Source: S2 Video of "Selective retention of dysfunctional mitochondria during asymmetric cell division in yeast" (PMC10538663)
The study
The authors expose Saccharomyces cerevisiae to oxidative stress, either by adding an oxidant to the medium or by producing hydrogen peroxide inside mitochondria, and study how mitochondria behave and are passed from mother cell to bud.

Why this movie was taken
It belongs to the first, basic experiments, in which the oxidant is added from outside. Wild-type cells expressing mitochondria-targeted GFP (mtGFP, which marks mitochondria) are treated with 0.5 mM H2O2. S1 Video is the untreated control. One small field is shown as a single panel. Differential interference contrast (DIC) images, showing cell outlines, were taken at the beginning and end; the fluorescence time lapse is of deconvolved z stacks (0.5 µm steps), one every 60 s for 30 min, played at 2 time points per second, so each image is repeated over several file frames. The exact delay between adding H2O2 and the first image is not stated. No scale bar is described.

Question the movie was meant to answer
What are the shape, arrangement and movement of mitochondria in cells exposed to H2O2, and do they change over time?

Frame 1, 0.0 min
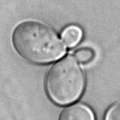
Two budding yeast mothers are each building a daughter, the stage at which a cell must deliver mitochondria through the bud neck. The upper mother joins its rounded bud through a clearly constricted neck. The smaller bud near the narrow end of the lower mother probably belongs to it, though that junction is less clear and the bud lies at a different focus. Both buds are well short of their mothers' size, so these cells have passed the G1 commitment to divide but are not near separation.

From other work, yeast mitochondria form a branched tubular network under the cell cortex, shaped by balanced fusion and Dnm1-driven fission. The motor Myo2 hauls tubules along actin cables into the bud, while anchors such as Num1 hold others in the mother. Peroxide can oxidise proteins, fragment the network and disturb the actin tracks, so the experiment asks whether mitochondrial form and delivery change.

This DIC image shows cell shape but not mtGFP, so the mitochondria's state is still unknown. The cells have intact outlines and no sign of lysis or collapse. The small dark granules inside the mothers may be lipid droplets, and the smoother areas may be vacuoles. Exposure has an unstated head start, so this is not necessarily an unstressed baseline.

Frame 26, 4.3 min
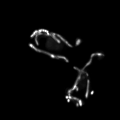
The smaller-budded cell is supplying its daughter with mitochondria despite the peroxide: an mtGFP tubule runs from deep in the lower mother, apparently without a break, into the small bud. That supports the earlier tentative pairing, allowing for an apparent offset between the DIC and fluorescence images. The larger bud contains only one visible short mitochondrion, close to its neck, while a tubule in its mother points toward it. It may have just crossed or broken off, but a single time point cannot show which.

Both mothers keep long tubules along the cortex, so their networks have not fragmented wholesale. Bright beads and short pieces occur mainly toward the mother ends away from the buds. They could reflect constriction, early fission or overlapping tubules; from other work, mitochondria are also anchored at that end. This is the first mtGFP view, so whether peroxide caused the beading, and whether anything is moving, remains open.

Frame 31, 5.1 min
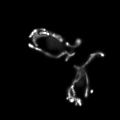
The mitochondrial network is still remodelling and feeding the buds within about a minute, so peroxide has not frozen it. In the upper cell, the bud's mitochondrion, separate before, now continues into a curved tubule reaching back toward the mother, probably through the neck. The mother tubule that pointed there may have advanced and fused with it, though its rear now looks separated from the rest of the mother's network, which would fit a break behind it. A second tubule in that mother has gained a fork near the neck, one arm pointing toward the bud.

In the lower mother, the gap in one cortical tubule has closed and a small loop has appeared, which suggests fusion, although tubules shifting in depth could look similar. Its bud keeps its connection, and the mtGFP-bright swelling now sits nearer the tubule's far end. The beads still cluster at the mother ends away from the buds, with no clear spread of fragmentation; the isolated piece beside the lower mother's network has barely moved.

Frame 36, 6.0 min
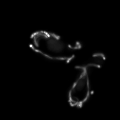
The lower cell has separated part of its bud's mitochondria from the mother network while keeping a second route toward the bud. The tubule that ran continuously into the bud is now a detached segment there, and a mother-linked branch with a bright tip extends below it, probably inside the bud along its other side. Fission would explain this, perhaps with the mother-side end swinging across or a new branch being pulled in; one-minute sampling cannot distinguish them.

In that mother, the free-ended cortical tubule now meets the basal cluster, closing a loop, probably by extension and fusion. The beads there have given way to smoother tubules. Overall dimming, shared by the isolated piece, may hide some beads, but this argues against progressive fragmentation.

In the upper cell, the bud mitochondrion has folded into a hook and its gap from the mother network has widened, supporting the earlier break. The forked mother tubule stays near the neck without clearly crossing.

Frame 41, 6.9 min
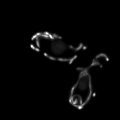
Fission and fusion are both still running, and here they act in opposite directions in the two cells. In the upper mother, the cortical tubule has broken near the pole away from the bud: a short piece stays at that pole and the long forked part faces the neck, with bright ends on either side of a clear gap. Allowing for a small shift of the whole field, neither outer end has moved much, so this looks like scission with local retraction rather than the forked part being hauled forward. Polar anchoring could hold the short piece. The forked part is more unevenly bright, possibly from constriction. The hook at the neck has become an arc that lies across the neck plus a separate round piece just inside the bud, probably another fission, and one that leaves the bud with its own fragment.

The lower bud's detached segment now appears rejoined to the mother network through a thin neck strand that forks inside the bud. This supports the second branch having entered the bud, and suggests the earlier separation was reversed by fusion. At that mother's far pole, tubules curl into an inner loop, so breakage there is not simply accumulating.

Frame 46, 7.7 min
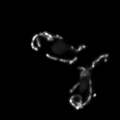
Fission and fusion continue side by side, and the two mothers have swapped roles. The lower mother has cut one of its two long cortical tubules: the neck-side part now ends in a bright rounded tip, clearly separated from the basal network, probably by Dnm1-driven scission followed by recoil. The tubule on the opposite side still links the pole to the neck region, so one break has not split the network. At the pole, the inner hook has merged into, or come to overlie, a simpler ring.

In the upper mother, the short polar piece has joined the neighbouring tubule into a continuous arc, probably by fusion, while its gap from the neck-facing tubule persists and has widened slightly. That tubule still has not visibly entered the bud.

The lower bud's fork has become one wavy tubule still reaching the neck. A separate dot near its far end probably pinched off the arc's bright tip, though it could be a remnant of the lost branch.

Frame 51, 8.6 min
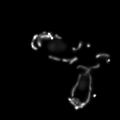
Fission outpaces fusion over this minute, mostly in the buds and the upper mother. The lower bud's wavy tubule has been cut in two: a mother-linked strand now ends just inside the bud, while a separate arc lies deeper, against the far side, as at 6.0 min. The bud thus keeps mitochondria even when its link breaks, and repeated cutting and rejoining here seems likely. The dot beside the arc has come closer and may be rejoining it.

In the upper bud, the round piece has moved away from the arc toward the bud tip, consistent with Myo2-driven transport, though drift is possible. In its mother, a new gap divides the polar piece from the bundle beside it, undoing the recent join. The neck-facing tubule's rear has drawn in while its front stays put, suggesting shortening rather than hauling.

The lower mother instead regrows: its cut tubule now reaches back almost to the basal network, whose ring has opened or collapsed. Its tubules stay long and smooth, so fragmentation is not uniform.

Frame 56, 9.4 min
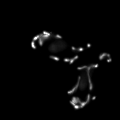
Fission now predominates in both cells, and the lower mother has joined in. Its second long cortical tubule has been severed partway along, just on the polar side of a bright swelling, with both ends still lined up across the gap, as scission would leave them. The other tubule's rear end, which had nearly reached the basal network, has instead swung outward, so that reconnection did not happen. The polar network now looks cut off from the mitochondria facing the bud. Such a split could leave one pool anchored in the mother while the other stays free to be inherited, though this is a guess.

In the upper mother, the neck-facing tubule has divided at its earlier thin point, with bright, rounded ends, probably matrix mtGFP gathering as the pieces shorten. The arc lying across its neck has contracted into two beads joined by a faint strand, one on each side of the neck or nearly so, perhaps a constriction before fission. The round piece inside the bud has barely moved, so sustained transport is not supported.

Fusion has not stopped: the lower bud's dot now appears joined to its arc. My earlier argument against progressive fragmentation is therefore weakened, but this could still be a fluctuation.

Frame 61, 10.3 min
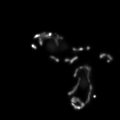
The lower mother has rejoined its network by fusion while withdrawing its arm from the bud. The tubule severed a minute ago is continuous again across the old gap, as expected if its aligned ends touched and fused, so my idea that the split set apart an inheritable pool loses support. The tubule stays thin at that junction and is also thin and kinked on the neck side of its bright swelling. Meanwhile, the bright-tipped arm facing the bud has pulled back from the neck, and the arm on the opposite side has bent down the cortex toward the other cut tubule. Loss of a hold on the bud side, or pull from the mother side, could explain this. The bud retains its own mitochondria, though its arc now has a faint gap.

In the upper mother, the polar arc has broken in two, with its outer piece still at the pole, and a nearby rod has become a bright bead, or turned end-on. A dim branched tubule now lies where a short rod was. The paired beads across its neck remain joined, so the suspected fission has not completed. Fragmentation is now clearly greater in the upper cell.

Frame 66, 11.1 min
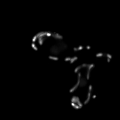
The lower mother has cut its rejoined tubule again, but at a different place, and the mitochondria on its bud side have shifted toward the neck. The new gap lies on the neck side of the tubule's bright swelling, about a fifth of the mother's length from the first cut, which lay on the polar side. The healed junction is still thin but has held, so this is not one weak point being cut twice; fission is striking several sites along one tubule. A smaller gap now separates the same tubule from the polar network. The bud-facing arms and the tubule cut earlier, both of whose ends advanced, moved slightly bud-ward while the polar network and isolated dot stayed put. That rules out simple field drift and fits Myo2 pulling against polar anchorage; recoil after scission could also contribute. The retreat at 10.3 min was therefore brief, and the idea of separate anchored and inheritable pools regains some support.

In that bud, the arc's faint gap has opened into a clear break, leaving a neck-side rod and a deeper piece still joined to the dot.

The upper mother's polar pieces have lengthened until they almost touch, its dim branch has drawn in, and no clear new cuts appear. Fragmentation has paused there, and the beads across its neck remain faintly linked.

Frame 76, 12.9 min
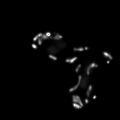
Scission is now splitting the lower mother's network into shorter units, while fusion continues inside its bud. The arch linking its two bud-facing arms has parted, leaving an isolated cortical rod on one side and a shorter bright-tipped arm still turned toward the neck. On that arm's side, the tubule nearer the pole has thinned and shed a round bead beside the polar network, which stays compact and anchored in place. The long tubule opposite remains intact, so fragmentation is piecemeal.

In that bud, the neck-side rod has moved inward and rejoined the deeper piece, while the dot has separated again. The bud therefore keeps its mitochondria despite a wider gap from the mother.

In the upper mother, the outermost polar piece has rounded up, and a bright piece has become ring-like. That could be a looped or swollen mitochondrion, as oxidative stress causes in other cells, but deconvolution can also hollow a bright bead. The paired beads across its neck have smoothed into one rod, so the fission I suspected there did not happen. The rod's front now nearly meets the round piece inside the bud, without a lasting join being clear.

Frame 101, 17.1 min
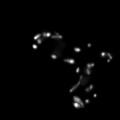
Rounding and shortening now dominate over cutting, and mitochondrial transport has become weak, with the upper cell losing ground at its neck. The rod that lay across that neck shortens and draws back to the mother side, leaving only the small round piece inside the bud. Delivery there has gone into reverse, whether because pulling from the bud failed or because the rod simply contracted. In the upper mother, the rod between the neck-facing tubule and the pole contracts into an oval, and the neck-facing tubule gathers its mtGFP into a bright bead with a tapering tail. In the lower mother, the detached cortical rod shortens and the bright polar tubule rounds up. Most pieces barely change place, so lost pulling or anchoring tension is a possible cause; matrix swelling is another.

Dynamics have not stopped. The lower mother's bud-facing arm split, its rear piece rounded briefly, then stretched back to touch the front, possibly refusing. In its bud, a bright bead has separated from a thin, beaded strand. Yet the long tubule opposite persists, thin but unbroken, and neither mother sends new mitochondria visibly into its bud.

The ring noted at 12.9 min soon became a solid bead, weakening a stable loop or swollen ring.

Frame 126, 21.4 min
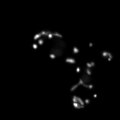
Transport into the buds remains stalled, but the lower mother still remodels its network quickly. Between two images one minute apart, its long, previously unbroken tubule draws its neck-side end back, and a thin strand now runs from it across the cell to the bead on the opposite side. That bead had formed over the preceding minutes as its tubule rounded up. Fusion is likely, after the free end swung over or the bead sent out a tubule, though overlap in depth is possible. The polar network also opens from a compact mass into looped strands, so the rounding I called dominant is partly reversible. The bud-facing arm, however, has parted again, so its suspected refusion did not last.

In the upper mother, rounding persists without net travel: the polar beads stay put. The neck-facing piece spreads its mtGFP into a short, even rod, while the dim cortical branch smooths and may be linking with polar pieces. No mitochondrion visibly enters either bud, so local fusion and shape change outlast long-range delivery.

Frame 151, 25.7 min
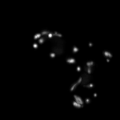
The lower mother's mitochondria still make and break contacts, but these changes neither rebuild the network nor supply the bud. The thin bridge from its long tubule to the opposite bead fades and parts within about two minutes. The bead keeps a short, mobile tail while the tubule's angled tip straightens, which supports a real tubular link, perhaps under tension, rather than depth overlap. At the pole, the brightest bead elongates, while the looped strands narrow into a compact bundle beside it. The bud-facing arm's rear piece swivels and again touches the front pair, though earlier contacts did not last.

In that bud, the bead and strand consolidate into one short body, probably by fusion or folding, as the strand's end pinches off as a dot. In the upper mother, the bright polar piece has separated from the dim cortical branch, so the linkage suspected at 21.4 min failed. Its beads stay in place, and nothing visibly enters either bud.

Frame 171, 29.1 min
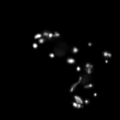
The cells have settled into compact, mostly stationary mitochondria that still change shape but are not rebuilding a network. In the upper mother, the polar beads hold their places, while the dim branched piece puts out a side arm and withdraws it within about a minute, then shortens. Local remodelling therefore persists where net transport does not. In the lower mother, the bright polar rod draws into two touching beads beside the persistent looped bundle, perhaps constriction before fission. The opposite bead's tail becomes short and stubby, consistent with lost tension. The long tubule remains unbroken, so fragmentation is still uneven within this one cell.

The bud-facing arm's rear piece separates and touches again, so its contacts remain temporary. In that bud, the short body now resolves into two joined lobes, making folding or contact likelier than the complete fusion I suggested at 25.7 min. The lower bud keeps this body and a dot, but the upper bud holds only one small round piece, with a compact mitochondrion waiting on the mother side of its neck. None visibly arrives from either mother. In the study's untreated control cell, by contrast, a long tubule is still present at this stage and another stretches toward the bud, so immobility on this scale is not explained by imaging alone.

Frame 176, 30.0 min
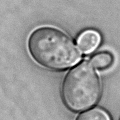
Both cells finish structurally intact, so the mitochondrial change happened inside cells that kept their shape rather than in cells that were lysing. This closing DIC image shows unbroken outlines and buds still attached and smaller than their mothers. The mothers' interiors look coarser than in the opening DIC image, with rounded clear areas that could be vacuoles, though a change of focus could contribute. Intact outlines do not prove viability, and mtGFP is not shown, so nothing can be said about the last minute's mitochondria. A faint line crosses the upper neck, but DIC cannot distinguish a septum from an optical edge.

The lower bud now opens visibly into its mother, confirming that pairing. Set against this outline, the upper cell's compact neck mitochondrion in the preceding mtGFP frame lies on the mother side, so that bud finishes with a single dot while the lower bud holds a larger body and a dot. Both buds look somewhat larger than at the start, so growth had not clearly stopped.

Over 30 minutes, tubules became mostly shorter, compact and nearly stationary, with local contacts continuing. The study's untreated control cell kept long, moving tubules for the same time and enlarged its bud. Peroxide therefore probably impaired transport and network maintenance here, though this rests on two treated cells and one control cell.

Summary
Each budding yeast mother must keep some of its mitochondria and send some through the neck. From other work, Myo2 pulls tubules along actin cables, Num1 and Mfb1 hold mitochondria in the mother [PMC5766657], and fission and fusion set their length. The time labels count the opening DIC still; mtGFP imaging really begins at label 4.3 min with one image per minute, so labels 6.9, 10.3 and 17.1 min are 3, 7 and 15 min into imaging. At 4–6 min both mothers held long cortical tubules, and the lower mother's network reached into its bud. The upper cell's mitochondrion lay across the neck and shed one round piece into its bud. From 7 to 11 min, tubules were cut, rejoined and cut again, while the lower bud lost its link to the mother and kept a separate pool. The upper cell fragmented earlier. Separate mtGFP bodies rose from about 6–8 to nearly 20 within the first 11 min of imaging, then stayed near that number while the pieces went on shortening and rounding. From 13 to 17 min, net travel weakened and the upper neck's rod drew back to the mother side. Weak pulling, lost tension or matrix swelling could explain this. After 17 min, local contacts and brief tubular bridges continued, but the network was not rebuilt and no mitochondrion visibly entered either bud. One tubule in the lower mother stayed comparatively long. The cells were structurally intact at 30 min.

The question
The mitochondria begin as long, partly branched cortical tubules and become mostly short, rounded bodies, with a compact looped bundle at the lower mother's pole. They change over time, unevenly: 6.9 min shows extended networks, 10.3 min discontinuous tubules and 17.1 min mostly compact pieces. Local remodelling persists, but sustained movement toward the buds is not visible late on: over the last 14 min tracked pieces shift by only about 5% of a mother's length or less. The untreated cell in S1 Video instead keeps one to five bodies including a long tubule throughout, keeps changing from image to image, and extends tubules toward its bud. This supports an effect of H2O2, though from two treated cells and one control cell. In S3 Video, a cell washed after 15 min in 0.3 mM H2O2 starts with compact pieces and regains tubules that reach its bud, with clear tubules about 15 min into imaging, so a milder version of this state is reversible. The movie excludes the earliest exposure and samples too slowly for fast transport. DIC at the beginning and end helps assign mitochondria to mother or bud.

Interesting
First, mitochondrial delivery stalls although bud growth does not clearly stop. Both bud outlines are larger at the end, by about a tenth to a third in area depending on the edge traced, against about half for the bud in the untreated cell. Growth may have slowed, but focus differs between the DIC images, so confidence is low. Bud volume and labelled actin cables should be measured with and without H2O2.

Second, the lower mother's tubule was cut, healed and then cut at a second site (9.4–11.1 min). The two cuts lay on opposite sides of a stationary bright swelling, about a fifth of the mother's length apart, and the healed junction stayed thin but held. Fission therefore seems to act at several places rather than at one persistent weak point, and the swelling may mark an anchor or a matrix-rich stretch between constrictions. Confidence is moderate for the separate sites and low for the cause. Faster imaging with Dnm1, ER and Num1 markers, and *dnm1Δ* cells, would test it.

Third, a faint diffuse patch lies inside each mother from the first mtGFP image and is weaker in the upper mother by 17.1 min, where it also changes from round to lobed. It is not centred on the clearest vacuole-like area in the closing DIC image, and the untreated cell shows no comparable patch at the start. It could be unimported mtGFP in the nucleus, vacuolar signal or deconvolution background; brightness differs between images for display reasons, so only its comparison within an image is useful. Confidence in its identity is low. Raw stacks, nuclear and vacuolar markers, and a strain without GFP would distinguish these.

